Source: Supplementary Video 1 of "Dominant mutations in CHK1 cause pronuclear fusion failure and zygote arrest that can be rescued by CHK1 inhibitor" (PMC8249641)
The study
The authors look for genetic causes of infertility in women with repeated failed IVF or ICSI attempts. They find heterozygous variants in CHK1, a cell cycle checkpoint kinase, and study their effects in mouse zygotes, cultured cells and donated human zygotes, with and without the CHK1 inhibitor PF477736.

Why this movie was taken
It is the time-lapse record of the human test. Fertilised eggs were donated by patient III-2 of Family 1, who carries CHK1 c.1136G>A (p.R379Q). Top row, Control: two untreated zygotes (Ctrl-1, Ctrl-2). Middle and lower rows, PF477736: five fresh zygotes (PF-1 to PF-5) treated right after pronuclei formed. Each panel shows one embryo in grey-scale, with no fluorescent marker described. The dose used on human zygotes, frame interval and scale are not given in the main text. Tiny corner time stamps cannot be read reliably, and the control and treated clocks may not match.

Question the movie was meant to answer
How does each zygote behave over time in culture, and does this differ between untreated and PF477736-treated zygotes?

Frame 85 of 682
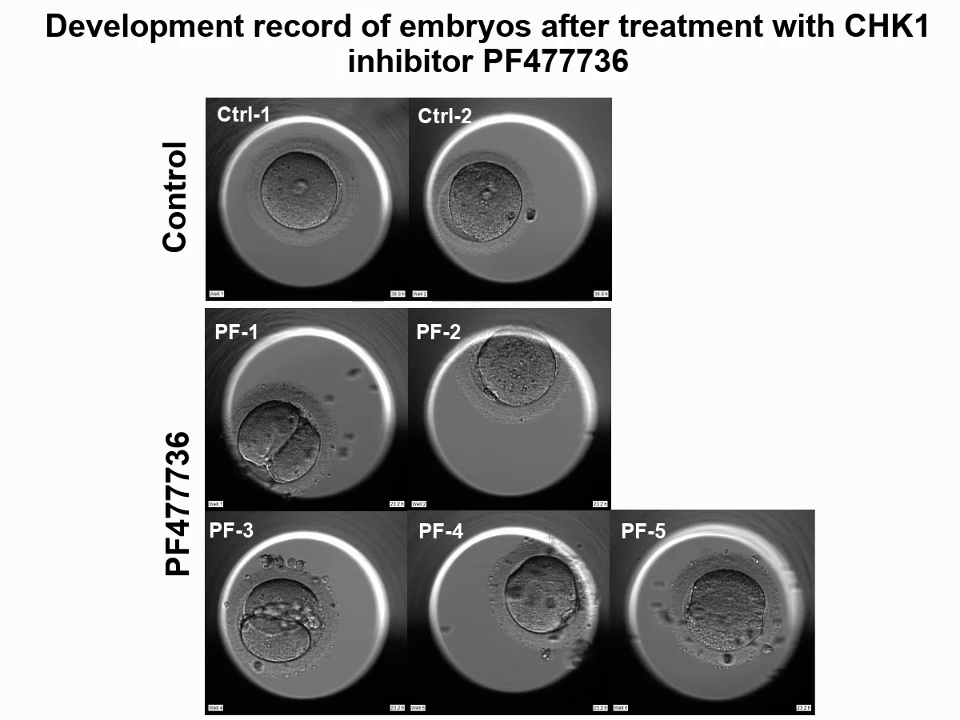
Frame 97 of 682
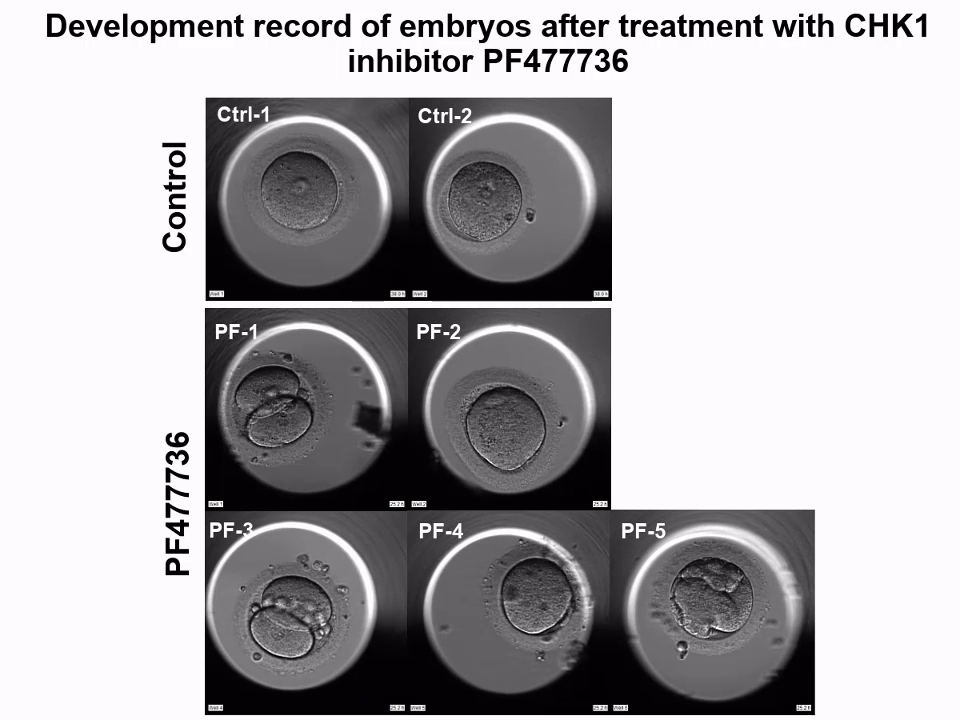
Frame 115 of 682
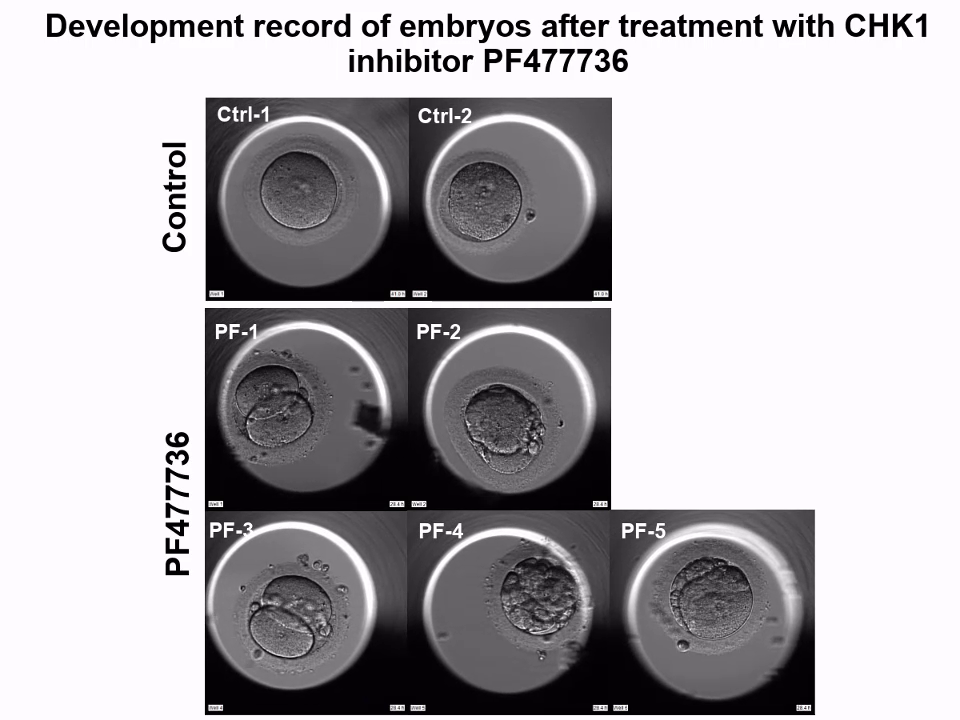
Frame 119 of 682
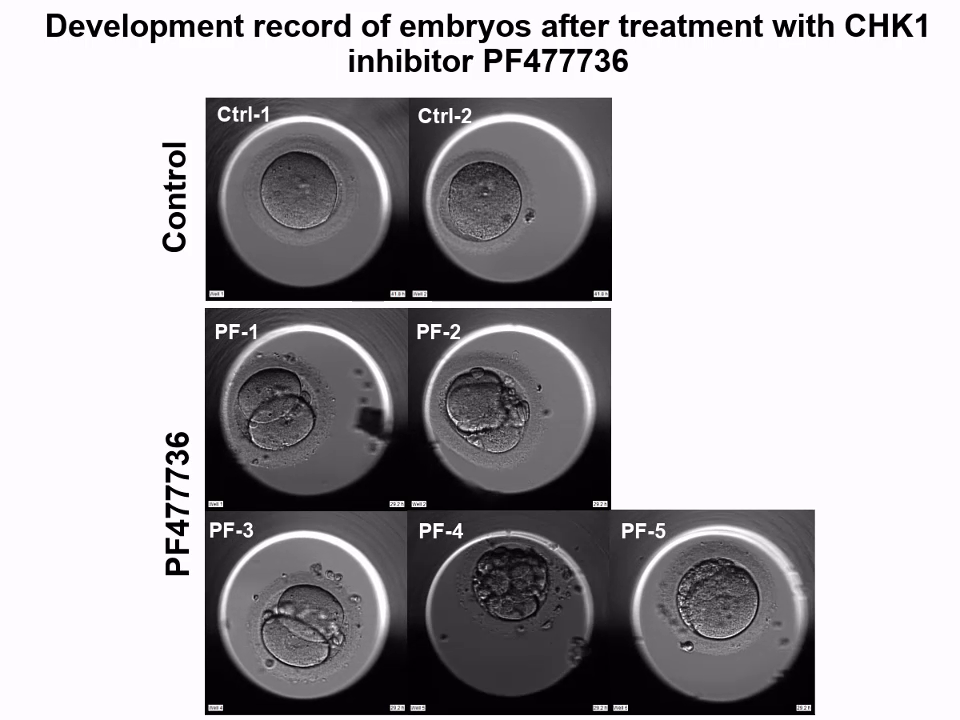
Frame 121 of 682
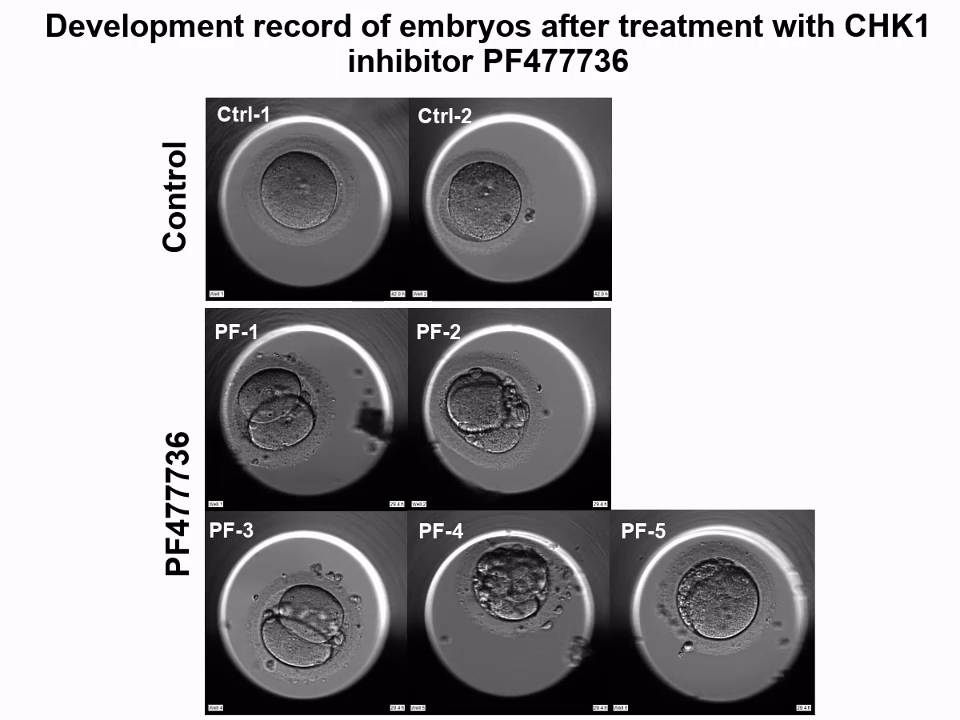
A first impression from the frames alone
The first division is orderly before a probable dish-handling event and disorderly after it. Between frames 85 and 97 (about 23.2 to 25.2 h) PF-1, PF-2 and PF-5 change position, and a dark angular object appears in PF-1's well and stays there. The treated dish was therefore probably handled. PF-1 and PF-3 had already completed their first cleavage and later became blastocysts. PF-5, PF-4 and PF-2 blebbed or fragmented around or after this time, and none became a clear blastocyst. If the handling was an inhibitor washout, medium change or fertilisation check, then temperature, pH, or loss of CHK1 inhibition during or before mitosis could explain the split. That would be an alternative to inhibitor-induced DNA damage. PF-4's apparent pronuclear loss at about 23.8 h falls in the same window, so a turn or focus change could have contributed to it. Handling is inferred, its purpose is unknown, and slower embryos may simply have been worse.

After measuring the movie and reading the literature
Mid-division dish handling confounds five human zygotes
A dish of five drug-treated human zygotes was disturbed at about 23 to 25 hours, after two had divided cleanly and at or before the first visible blebbing of the three that divided badly, but one of those three was already changing shape and another was already losing its pronuclei, so whether the handling did harm is untested.

What cannot be tested comes first: there is no sham wash, no untreated zygote that divides, no handling log and no second movie, and only odd frames were decoded. Five zygotes cannot show cause.

The zygotes came from a carrier of a CHK1 variant and were given a CHK1 inhibitor. Two divided cleanly and became blastocysts; three blebbed or fragmented and degenerated (Table S5). The first reader saw signs that the dish was handled between these groups.

The handling is real. All five treated wells jump together several times from 23.2 to 25.2 h and again at 28.7 h, while neither control jumps. Embryos were moved selectively: PF-2, PF-3 and PF-5, then PF-1 as a dark object arrived, then PF-2 and PF-4 at 28.4-28.7 h. The supplement gives a likely reason: transfer to drug-free medium at the 2-cell stage. Matching that step to these jumps is inference; PF-4's debris shows it stayed in the same well.

The order also holds for what can be seen: two of two clean first cleavages came before, and three of three blebbing episodes began at or after, the first displacement. With five embryos, random order would put both clean ones first one time in ten.

Two measurements loosen the causal link. PF-5's outline changed at 23.2 h in a static dish (35 of 72 edge positions, against at most 5 before), although the zona ring changed somewhat too and a normal early furrow would look similar. PF-4's pronuclei were fading before the first jump, and it blebbed at 26.6 h without being shifted in its well, although its outline rounded across the jump. PF-2 blebbed over four hours after moving and was a one-pronucleus zygote, a class with fewer blastocysts (abstract).

Later divisions cut both ways. PF-1 failed a blebbing second division at 34-37 h with no handling nearby, which argues against mechanical shock but not against drug loss. PF-3 divided fairly well 2.5 h after the 28.7 h event, which argues against both, though it was no longer a zygote. Chaotic cleavage is common, and fragmentation goes with poor development.

I favour slow or abnormal zygotes dividing badly while the wash happened alongside (about 70%). Drug loss (15%) and handling shock (10%) remain open. What is left beyond the source paper is a timing confound: in this movie, three of five zygotes had not completed first division when the dish was handled, which the text and Methods passages I read do not discuss.

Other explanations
1) Handling, temperature or pH shock during mitosis (about 10%). For: PF-5 was changing shape and PF-4 had just lost most of its pronuclear texture when the dish moved; PF-4 rounded across the jump. Against: both changes began in a static dish; PF-2 blebbed over 4 h later; PF-1's second failure had no event nearby; PF-3 divided fairly well 2.5 h after the f117 event.

2) Loss of CHK1 inhibition before first cytokinesis (about 15%). For: washout is in the Methods; 3 of 3 zygotes not yet 2-cell fared badly; PF-1's bad second division also followed the presumed washout. Against: PF-3's second division did too and was fairly orderly; PF-5's and PF-4's changes began earlier; the wash time is inferred.

3) Inhibitor-induced DNA damage as the sole cause (about 5%). Another CHK1 inhibitor raised gammaH2AX at regular dose but not at 30 nM in mouse zygotes. No DNA marker here.

4) Ordinary chaotic cleavage, about 15% of ICSI embryos in one series. It belongs to the favoured account; 3 of 5 is above that rate, in a selected cohort.

5) Splice or display artefact: unlikely for treated jumps, since stamps advance and PF-4's debris persists. The control freeze after f423 is padding.

Fig. S11's fragmented thawed zygotes do not settle 1-3: their wash timing is not shown.

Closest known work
Nearest opened: PMC8249641 (source; text read in full): same embryos, drug schedule and outcomes. Left as new: only the timing of the handling against each zygote's division, n=5.
PMC8783945 (passages opened): CHEK1 R442Q mouse zygotes rescued by CCT244747, dose sets DNA damage; same rescue idea, different drug and species; passages read do not test washout timing.
PMC11549291 (passages opened): CHK1 variants disturb zygote F-actin through MICAL3 and pronuclear breakdown; a possible cortical route, no washout test in passages read.
PMC13218983 (passages opened): 138,178 embryos, chaotic cleavage about 15% in ICSI; same phenotype, no drug.
PMC4831697 (passages opened): fragmentation and low day-3 cell number go with fewer blastocysts.
PMC10964251 (abstract only): 1PN blastulation 17.0% against 32.1% for 2PN.

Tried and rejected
Whole-panel differences could not separate dish from embryo shift, so rim fits and rotated template matching were added. Matching is unreliable for PF-5, for PF-1 at 87>89 and 95>97, and for blebbing cells (NCC about 0.35-0.55); those were judged by eye, and the PF-2 and PF-4 sizes at 115>117 are approximate. A check printed nothing and was rerun as a check. The PF-5 circle fit in a check hit its radius limit, so edge correlation with a hand-set centre is used. 'PF-4's pronuclear loss is a turn or focus change made by handling' was rejected: fading starts while the well is static, though focus drift inside the cell is not excluded. PF-2's pronuclear breakdown could not be timed. My earlier title, that handling preceded few bad divisions, was dropped: visible blebs followed or coincided with it in 3 of 3.

